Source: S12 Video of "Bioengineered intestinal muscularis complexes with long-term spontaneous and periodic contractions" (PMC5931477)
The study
The authors isolate intestinal muscularis cells (IMC, a mixed population from the smooth muscle layers) from 3 to 7-day-old mice and culture them in a new serum-free "muscularis medium". They ask which cell types are kept and how the cultures behave, including the roles of smooth muscle cells, interstitial cells of Cajal (pacemaker cells of the gut) and neurons.

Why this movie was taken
It is part of the tests of pacemaker activity. Murine IMC, 28 days in muscularis medium, were loaded with the calcium indicator Fluo-4 (green, brighter when intracellular calcium rises). No drug or stimulus is described for this movie. Single panel, fluorescence video microscopy at room temperature (22 to 25°C), 100x magnification, played in real time; no clock or scale bar is visible in the frames supplied. The white arrow, seen in the first frame, marks the cell cluster chosen for the intensity recording. Cell types are not distinguished by colour. Tissue movement can also alter local brightness.

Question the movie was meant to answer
Does intracellular calcium change over time in these unstimulated cultures, where and with what timing, and how does any change relate to any movement of the cells?

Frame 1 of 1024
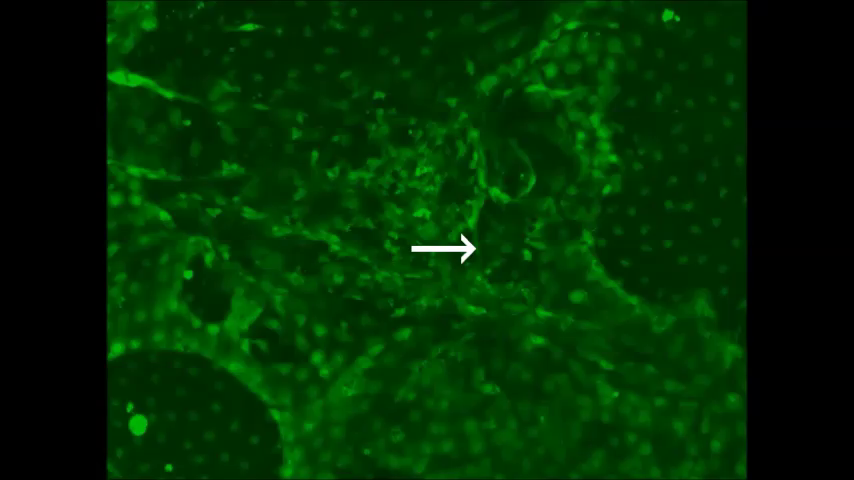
After 28 days, these muscularis cells have organised into a tissue-like network rather than an even monolayer. Elongated cells form strands and crowded clusters, which border thin sheets where Fluo-4 shows mainly dim, evenly spaced round spots, probably the nuclei of flat, spread cells. Smooth muscle, interstitial cells of Cajal (ICC) and enteric neurons may all be present, but the dye does not tell them apart.

In the intact gut, ICC release calcium from internal stores and open calcium-activated chloride channels. The resulting depolarisation passes through gap junctions to smooth muscle, where voltage-gated calcium entry drives contraction. Neurons adjust this rhythm but are not needed to generate it. The recording asks whether the culture produces calcium changes without a stimulus, and whether they occur together with movement; room temperature would probably slow any rhythm.

For now, the frame gives only a starting state. Fluo-4 is brighter in the strands and clusters than in the flat sheets, but thickness and dye loading could explain this as well as calcium. A few isolated, very bright round bodies are probably rounded or dying cells. The cluster marked by the arrow is fairly dim, lying beside the dense central network, so a rise there should be detectable. Whether it is resting or between calcium transients cannot yet be known.

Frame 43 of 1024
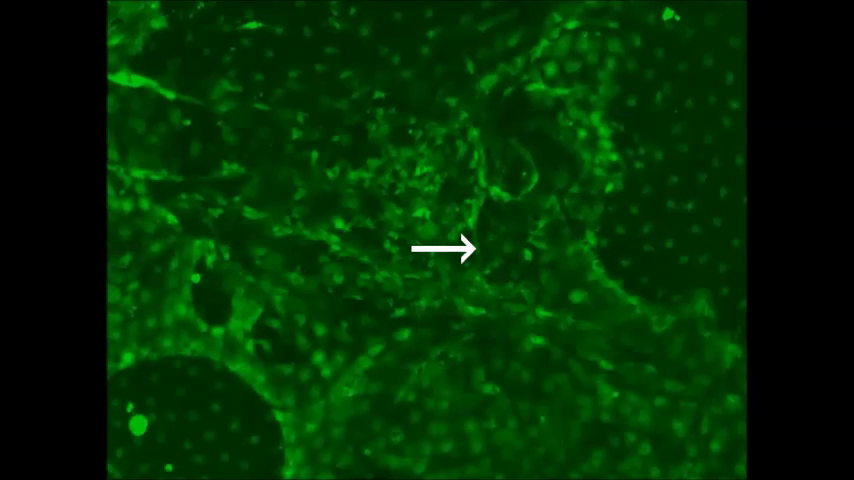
The muscularis network is already working without a stimulus, and calcium rises just before the centre contracts. At first both regions are letting go: until about frame 11 the loop beside the central network widens, the strand around the oval gap moves outward and Fluo-4 dims slightly in the patch at the arrow tip. That patch then brightens by about 17%, starting near frame 17, halfway up by 18 and peaking near 27. The loop follows, halfway in by about frame 24 and narrowest near 31. By frame 43 the patch is dim and the loop open again. Since the brightening comes first and lies within the patch, it is probably a true calcium transient that triggers shortening, rather than tissue crowding.

The strand also contracts. Its outer side turns inward after frame 11, shifts most between about frames 15 and 29, and stays in at 43, narrowing the gap while the nearby sheet's nuclei stay fixed, which rules out field drift. It starts before the patch brightens, so this transient probably does not trigger it. Brightening along the strand could be compaction. One cycle establishes neither a rhythm nor ICC pacing.

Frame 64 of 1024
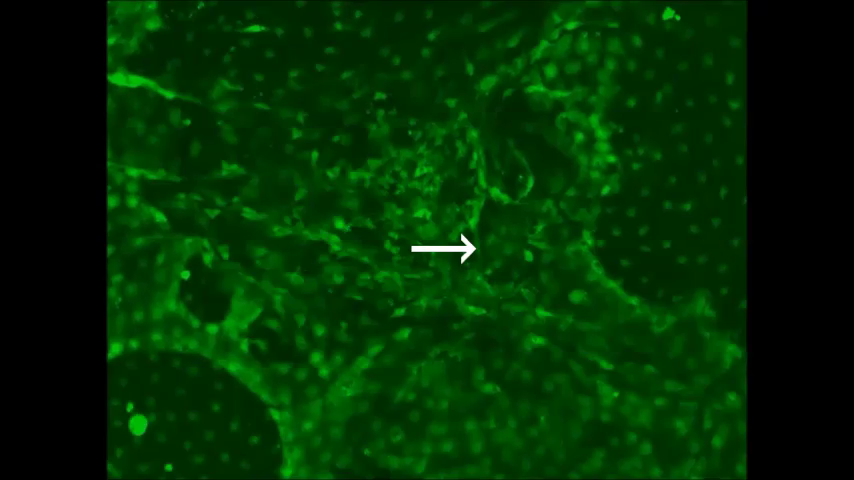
The strand around the oval gap relaxes while the centre fires a second calcium transient and starts to contract. The strand's outer side and the round body on its rim hold until about frame 50, recoil quickly by about frame 60, then settle more slowly. The opposite rim barely moves, so the gap widens. A hold followed by recoil suits smooth muscle, with calcium removal probably ending the force and stretched neighbours helping to restore shape.

In the arrowed patch Fluo-4 rises again from about frame 57, is halfway up by 59 and peaks near 63, about 40 frames after the first transient. The loop beside the central network is halfway in by about frame 62 and still narrowing at 64, drawing along nuclei at the near edge of the large flat sheet; the small sheet by the strand stays fixed. Calcium therefore precedes movement again, so this is probably an active contraction of the centre and not a passive response to tension lost from the strand. Two transients suggest recurrence without proving a rhythm.

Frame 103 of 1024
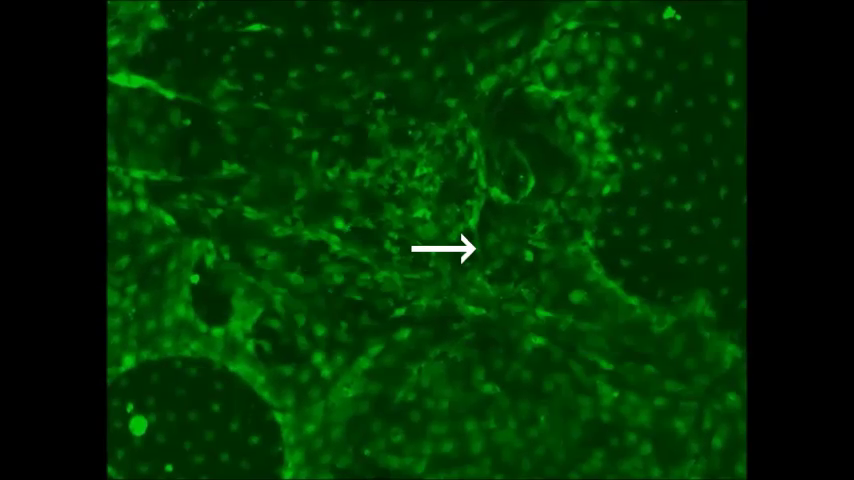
The strand is being pulled inward again while the centre completes its second calcium-contraction cycle and starts a third. The strand rests until about frame 71, moves partway in by about frame 81, slows, then advances again from about frame 95 and is still advancing at 103. The opposite rim moves much less and the nearby sheet's nuclei stay fixed, so the gap narrows. The two-step approach may mean that coupled smooth muscle cells are recruited in groups.

In the arrowed patch Fluo-4 falls back by about frame 81 as the loop reopens, then rises again, halfway by about frame 96 and still bright at 103. The loop stays open until this rise is under way and is halfway in at about frame 102. The transients now lie about 40 and 38 frames apart, whereas the strand's two onsets are nearly 60 apart. The centre is therefore repeating more often than the strand, as expected if each has its own source of excitation. A pacemaker could explain the centre's regularity, but its cell type is not shown.

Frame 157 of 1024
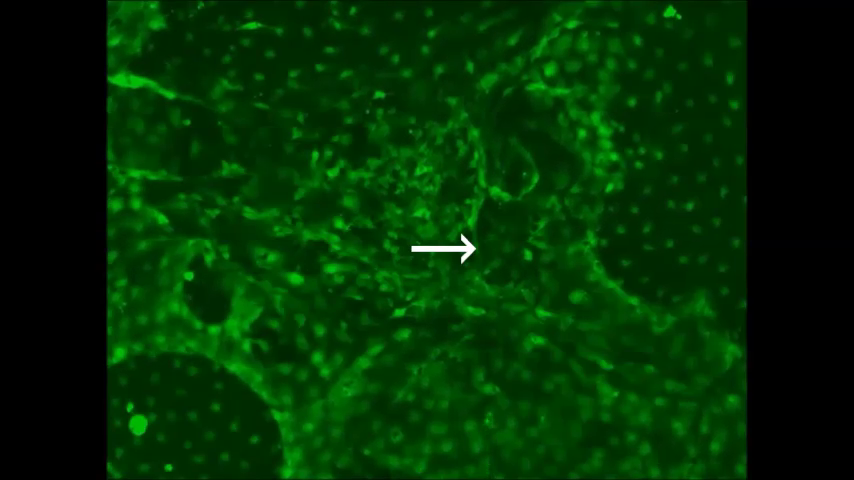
The strand completes a long second contraction while the centre goes through two. The strand's outer rim and round body are nearly fully in by about frame 112, ease slightly around frame 125, are drawn in again by 147 and recoil by 157. The partial slackening suggests two contractions that fused before the muscle could fully relax, which would explain why this pull outlasts the first. Fast release again fits falling cross-bridge force and elastic recoil.

In the arrowed patch one calcium transient peaks near frame 105 and fades by about 120; another is halfway up by 134 and peaks near 139. The loop is narrowest a few frames after each, near 111 and 143, and open again by 157. The four transients so far come about 37 to 40 frames apart, a steady rhythm beside the uneven strand. Because the patch brightens before the loop moves and dims as it reopens, calcium probably controls the centre's cycle. The strand stays in through a full calcium rise and fall in the patch, so its force does not simply follow that calcium.

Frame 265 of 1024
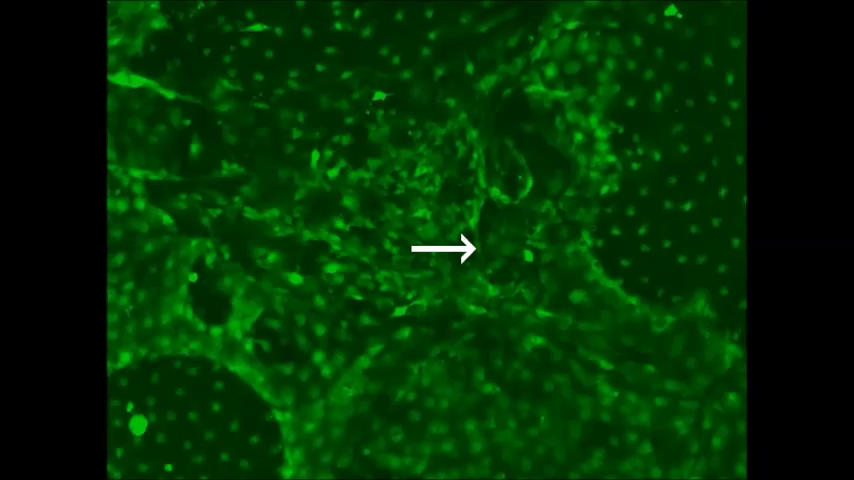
The centre beats steadily through three more calcium-contraction cycles, while the strand completes a third pull and starts a fourth. In the arrowed patch Fluo-4 rises halfway by about frames 169, 212 and 256, and the loop is narrowest near 181, 227 and 267, each time about ten frames or so after the rise. Calcium thus leads every central contraction here, as expected when calcium activates the contractile machinery. Tissue bordering the large flat sheet is drawn away from it each time.

The strand's outer rim and round body start inward near frame 178, reach their limit by about 213 and recoil by 231. They rest until about 247 and are well pulled in by 265. Its four onsets are about 60, 100 and 70 frames apart, far less regular than the centre.

The first of these three transients comes just before the strand starts to pull, the second as it nears release and the third as it pulls in again. The lack of a fixed order argues for separately excited muscle groups, weakly linked if at all. ICC could drive either, but remain a guess.

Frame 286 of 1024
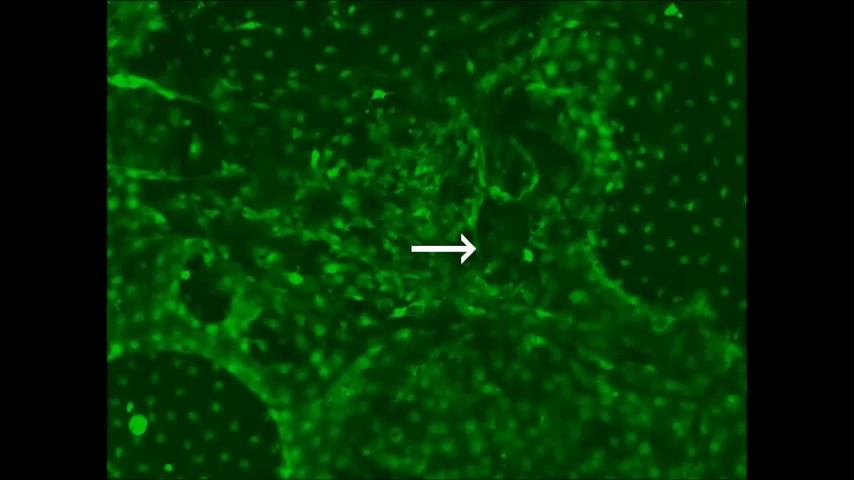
Calcium falls in the arrowed patch and the centre relaxes, shortly before the strand ends its fourth contraction. Fluo-4 in the patch is still raised at frame 269 but near its resting level by 275. Over the same frames the loop reopens and tissue moves back toward the large flat sheet. The darkening is the end of a calcium transient that had risen before the loop narrowed, so tissue thinning is not needed to explain it.

The strand's outer rim and round body stay pulled in until about frame 275 and have largely recoiled by 286, while the nearby sheet's nuclei stay fixed. The release is quick, as expected when cross-bridge force falls and stretched neighbours recoil. This hold is much shorter than in the second cycle, so contraction duration varies as well as timing.

The two regions relax close together here, but they did not in earlier cycles. Overlap by chance between a faster and a slower cycle is enough to explain it, although weak coupling through gap junctions or tension remains possible.

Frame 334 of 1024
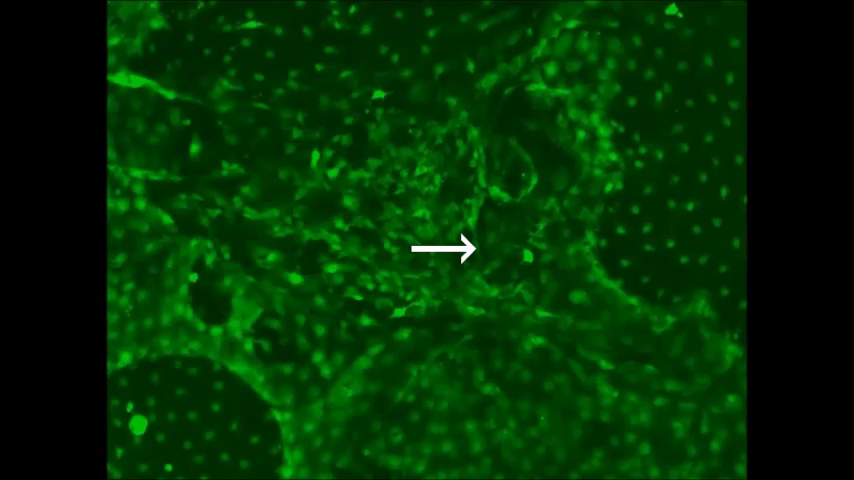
The centre contracts while the strand rests, then starts again as the strand holds its fifth pull. In the arrowed patch Fluo-4 is halfway up by about frame 290 and peaks near 297; the loop is narrowest near 301 and open again by about 310. The next transient is halfway up by about 331, and at frame 334 the loop is just beginning to narrow. The calcium rises remain about 40 frames apart and still come first.

The strand's outer rim and round body are near full relaxation at about frame 293, start inward around 301, make most of the movement by about 310, then creep further and are held at 334. The opposite rim moves little and the nearby sheet's nuclei stay fixed. A quick rise followed by a near-steady hold suits smooth muscle, in which cross-bridges can maintain force after the initial shortening.

The strand's onset comes roughly 55 frames after its fourth, again unlike the centre's interval. Shortening of the centre around frame 300 without the strand supports separately excited groups.

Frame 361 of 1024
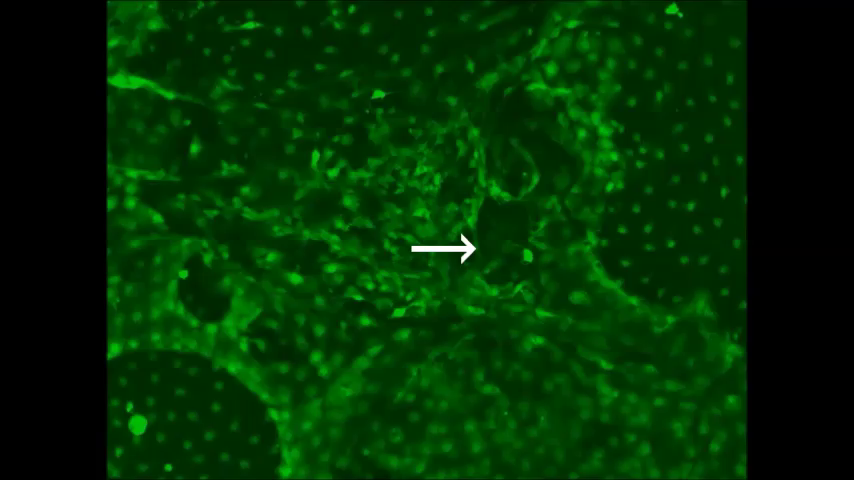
Both regions relax, the centre first and the strand shortly after. In the arrowed patch the calcium transient peaks near frame 337, and the loop is narrowest near 341. Fluo-4 then falls and the loop has reopened by about 353, so the contraction again follows the calcium rise and ends as calcium is cleared. The dark, sharply bounded look of the patch by frame 361 is its resting state between transients, sharpened a little by a refresh of the video at that frame.

The strand's outer rim and round body stay pulled in until about frame 347, then move outward through 352 and 357 and slightly further by 361, so the gap widens. The opposite rim changes little, and nuclei in the nearby flat sheet stay fixed. The pull lasted about 55 frames, between the brief fourth contraction and the long second one. Muscle cells along the strand may lose force at slightly different times. No comparable calcium signal has been separated from movement in the strand, so what drives it there is still inferred.

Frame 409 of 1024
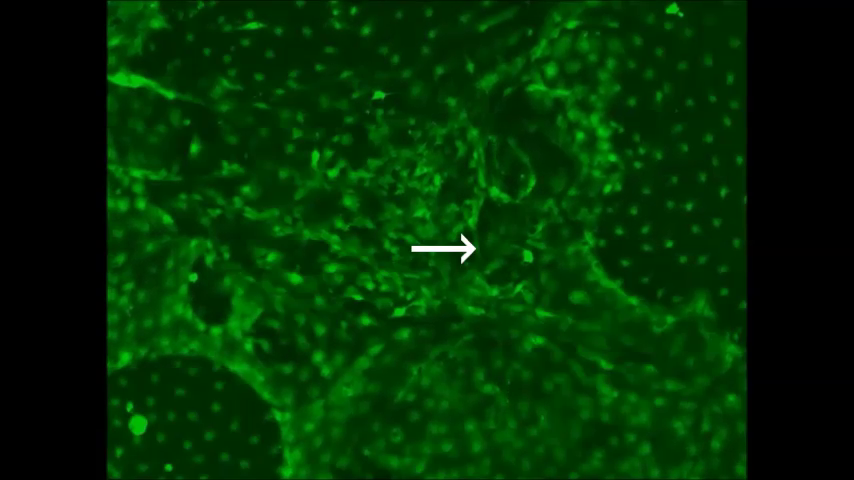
The centre completes one calcium-contraction cycle and begins another while the strand contracts a sixth time. In the arrowed patch Fluo-4 is halfway up by about frame 369 and peaks near 377; the loop is narrowest near 381 and reopens by about 391. The next transient is halfway up by about 407, and the loop is already partway in at frame 409. The intervals are again about 38 frames. The patch fills with signal because calcium rises: it brightens within a few frames, before or just as the tissue starts to shift, so crowding cannot account for the onset.

The strand's outer rim and round body start inward near frame 375, make most of the movement by 385, then creep through 409 with no release yet. The opposite rim moves much less and the nearby sheet's nuclei stay fixed. Rapid shortening followed by slow creep resembles the fifth pull, perhaps as more muscle cells join or neighbouring tissue yields. The onset follows the fifth by roughly 75 frames, so the strand remains slower and less even than the centre.

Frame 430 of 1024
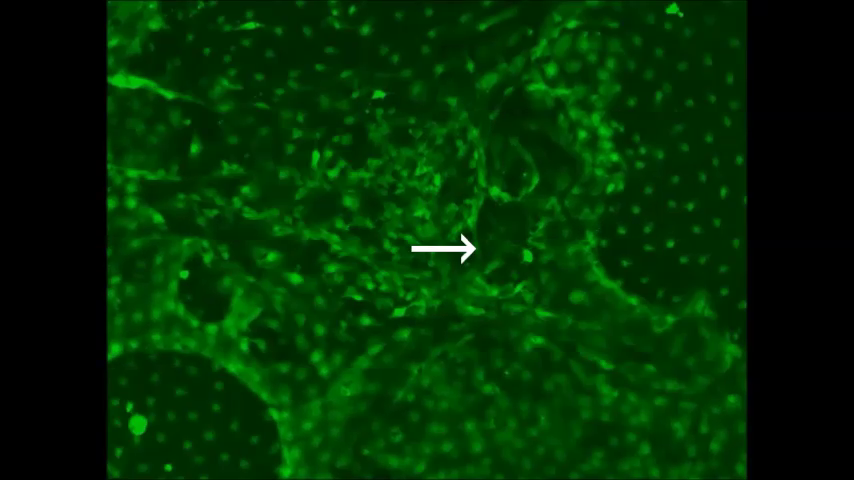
The centre and the strand relax almost together. In the arrowed patch the calcium transient peaks near frame 411 and is still high at 419, then falls sharply by 423. The loop, narrowest near 415, reopens over frames 419 to 427 as tissue moves back toward the large flat sheet. The patch's darkening is calcium returning to its resting level, and the muscle lets go as it does so.

The strand's outer rim and round body stay pulled in until about frame 419 and move outward mostly by 427, so the gap widens, while the nearby sheet's nuclei stay fixed. This pull lasted about 50 frames, much like the fifth, so duration may be steadier than the intervals between contractions. The quick release suits falling cross-bridge force plus elastic recoil.

Such near-coincident release has happened before, around frames 275 to 286, but other strand releases fell at different points of the central cycle. It is therefore probably overlap between two rhythms rather than one region driving the other.

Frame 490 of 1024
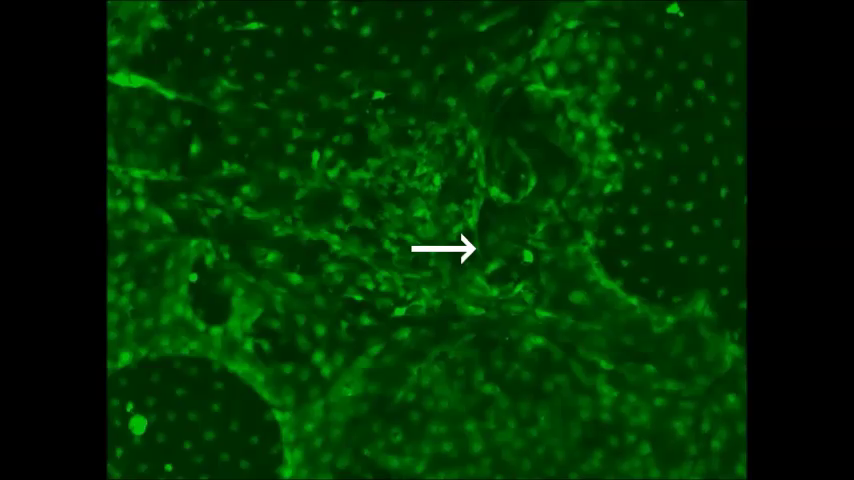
The centre completes one calcium-contraction cycle and starts another, while the strand contracts for the seventh time. In the arrowed patch Fluo-4 is halfway up by about frame 447 and peaks near 455; the loop is narrowest near 457 and open by about 467. A second transient is halfway up by about 485, and at frame 490 the patch is bright and the loop roughly halfway in. Calcium leads movement by a few frames both times, so the brightening is not simply tissue crowding into the patch.

The strand's outer rim and round body rest until about frame 440, complete most of their shift by 460 and then creep through 490, with no release yet. The gap narrows and the border with the nearby flat sheet is dragged along, while that sheet's nuclei stay fixed. The onset follows the sixth by roughly 70 frames.

The strand and patch become active together near frame 447, but by frame 490 the centre is on its second contraction while the strand is still on one. They can start together without staying in step.

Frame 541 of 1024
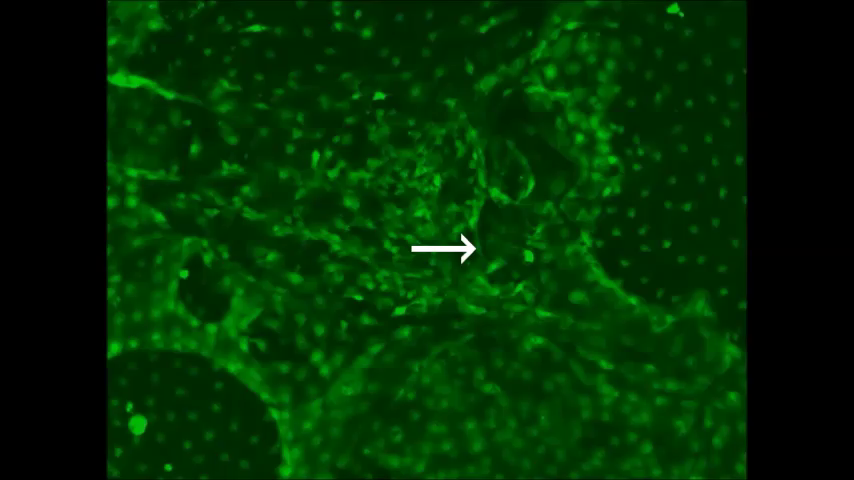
The strand holds its seventh contraction unusually long, while the centre relaxes, pauses and contracts again. In the arrowed patch one calcium transient peaks near frame 493, with the loop narrowest near 495 and reopening by about 503. The next is not halfway up until about frame 534, an interval of 50 frames, the longest so far. It peaks near 539, and at frame 541 the loop is pulled in and tissue has shifted away from the large flat sheet. The centre's rhythm is therefore steady but not fixed.

The strand's outer rim and round body stay pulled in with little net change through about frame 525, then recoil through 533 and 541, so the gap widens while the nearby sheet's nuclei stay fixed. The pull lasted nearly 90 frames from onset. Prolonged force could come from sustained calcium entry, fused contractions or slowly cycling cross-bridges, which let smooth muscle hold tension cheaply; the movie cannot distinguish these. The strand lets go just as the centre tightens, which separates the two clearly.

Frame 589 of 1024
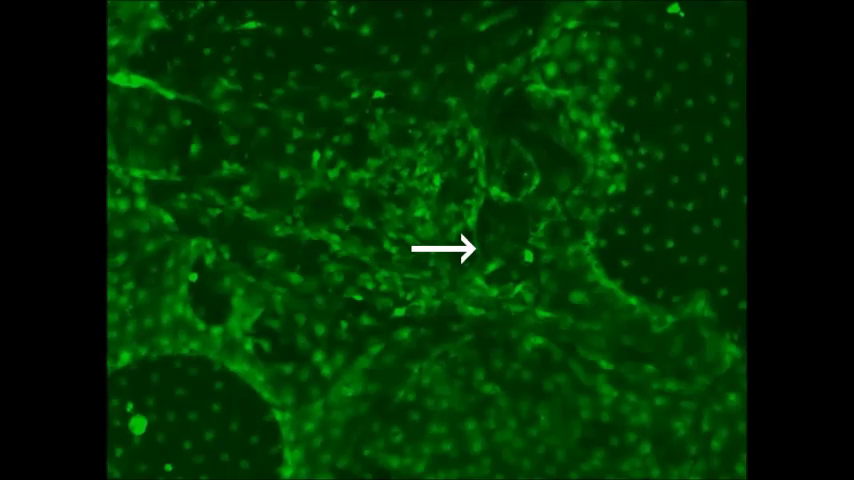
The centre fires a weak calcium transient and makes a correspondingly weak contraction as the strand pulls in for the eighth time. The previous central cycle ends by about frame 555, with the patch dim and the loop open. In the arrowed patch Fluo-4 then rises by only about 5%, halfway by frame 572 and peaking near 577, against roughly 11 to 20% in earlier cycles. The loop narrows only about half as far as usual, near frame 579, and is wide again at 589. A smaller calcium rise producing a smaller movement supports calcium as the control of contraction; fewer recruited cells or a smaller rise in each would look the same.

The strand's outer rim and round body stay relaxed through about frame 549, move inward from about 555, creep through 573 and are nearly still from 581, while the nearby sheet's nuclei stay fixed. The onset comes roughly 110 frames after the seventh, so the long hold delayed this cycle. After release the muscle can evidently be re-excited within a short rest.

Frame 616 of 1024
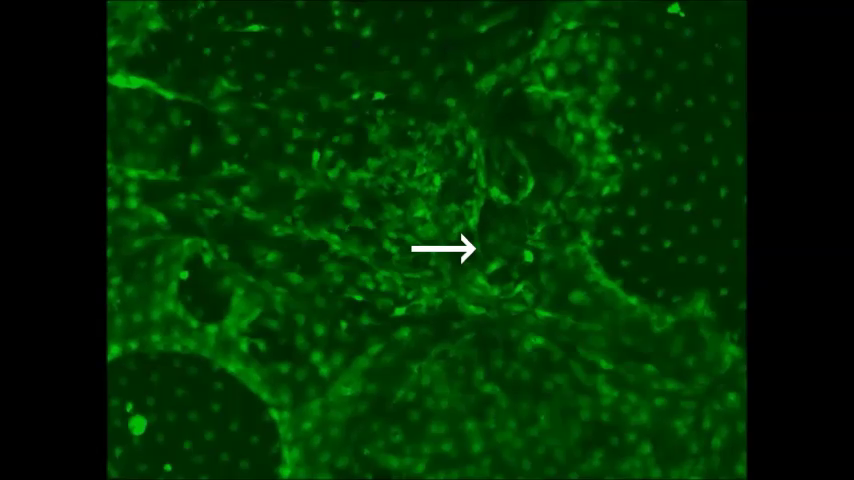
The centre recovers a full-sized calcium transient and tightens as the strand relaxes from its eighth contraction. In the arrowed patch Fluo-4 rises from about frame 603 and is halfway up by 608. The loop is halfway in by about frame 611 and still narrowing at 616, as tissue bordering the large flat sheet shifts away from it. The calcium rise comes first, so the centre probably shortens through its own muscle; loss of tension from the strand is not needed to explain it. The weak cycle before was therefore a temporary dip.

The strand's outer rim and round body hold until about frame 593, move outward through 611 and barely change by 616, so the gap widens and nuclei in the nearby flat sheet stay fixed. This pull lasted roughly 50 frames, little more than half the seventh. Its gradual release resembles the fifth, perhaps because the muscle cells lose force at slightly different times. As in the seventh cycle, one region relaxes while the other contracts, but earlier releases coincided, so this opposition is not a fixed rule.

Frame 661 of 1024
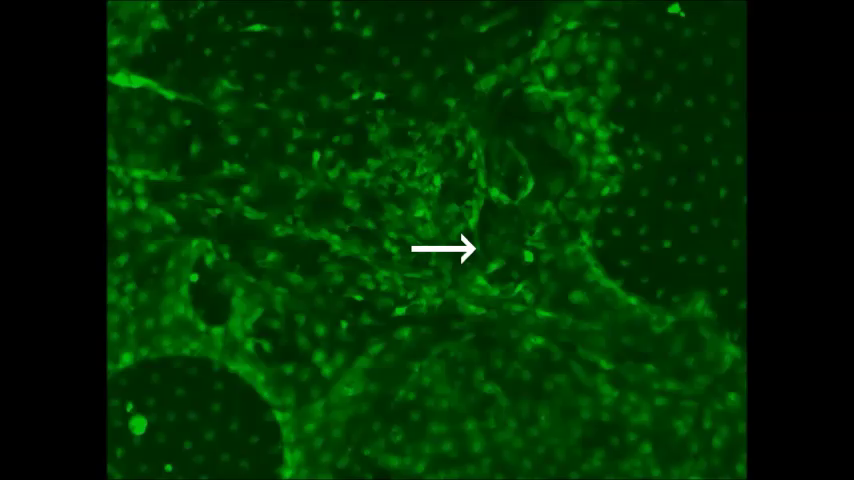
The strand contracts for a ninth time, while the centre relaxes and contracts again within the same pull. In the arrowed patch the calcium transient peaks near frame 619, with the loop narrowest near 621. Both return, and the loop stays open through about frames 629 to 648. Fluo-4 then rises again, halfway by about 649 and peaking near 657, and the loop is halfway in by 653 and almost fully in at 661. The interval is about 41 frames and the order is unchanged, calcium before movement, so the darkening and refilling of the patch is a calcium cycle rather than a product of the shift.

The strand's outer rim and round body are edging inward by frame 623, then creep steadily through 661 without recoiling. The opposite rim moves much less, and the nearby sheet's nuclei stay fixed. The onset comes about 65 frames after the eighth. The slow build-up lacks the quick start of the fifth to seventh pulls, probably because muscle cells are recruited gradually or some have not fully recovered.

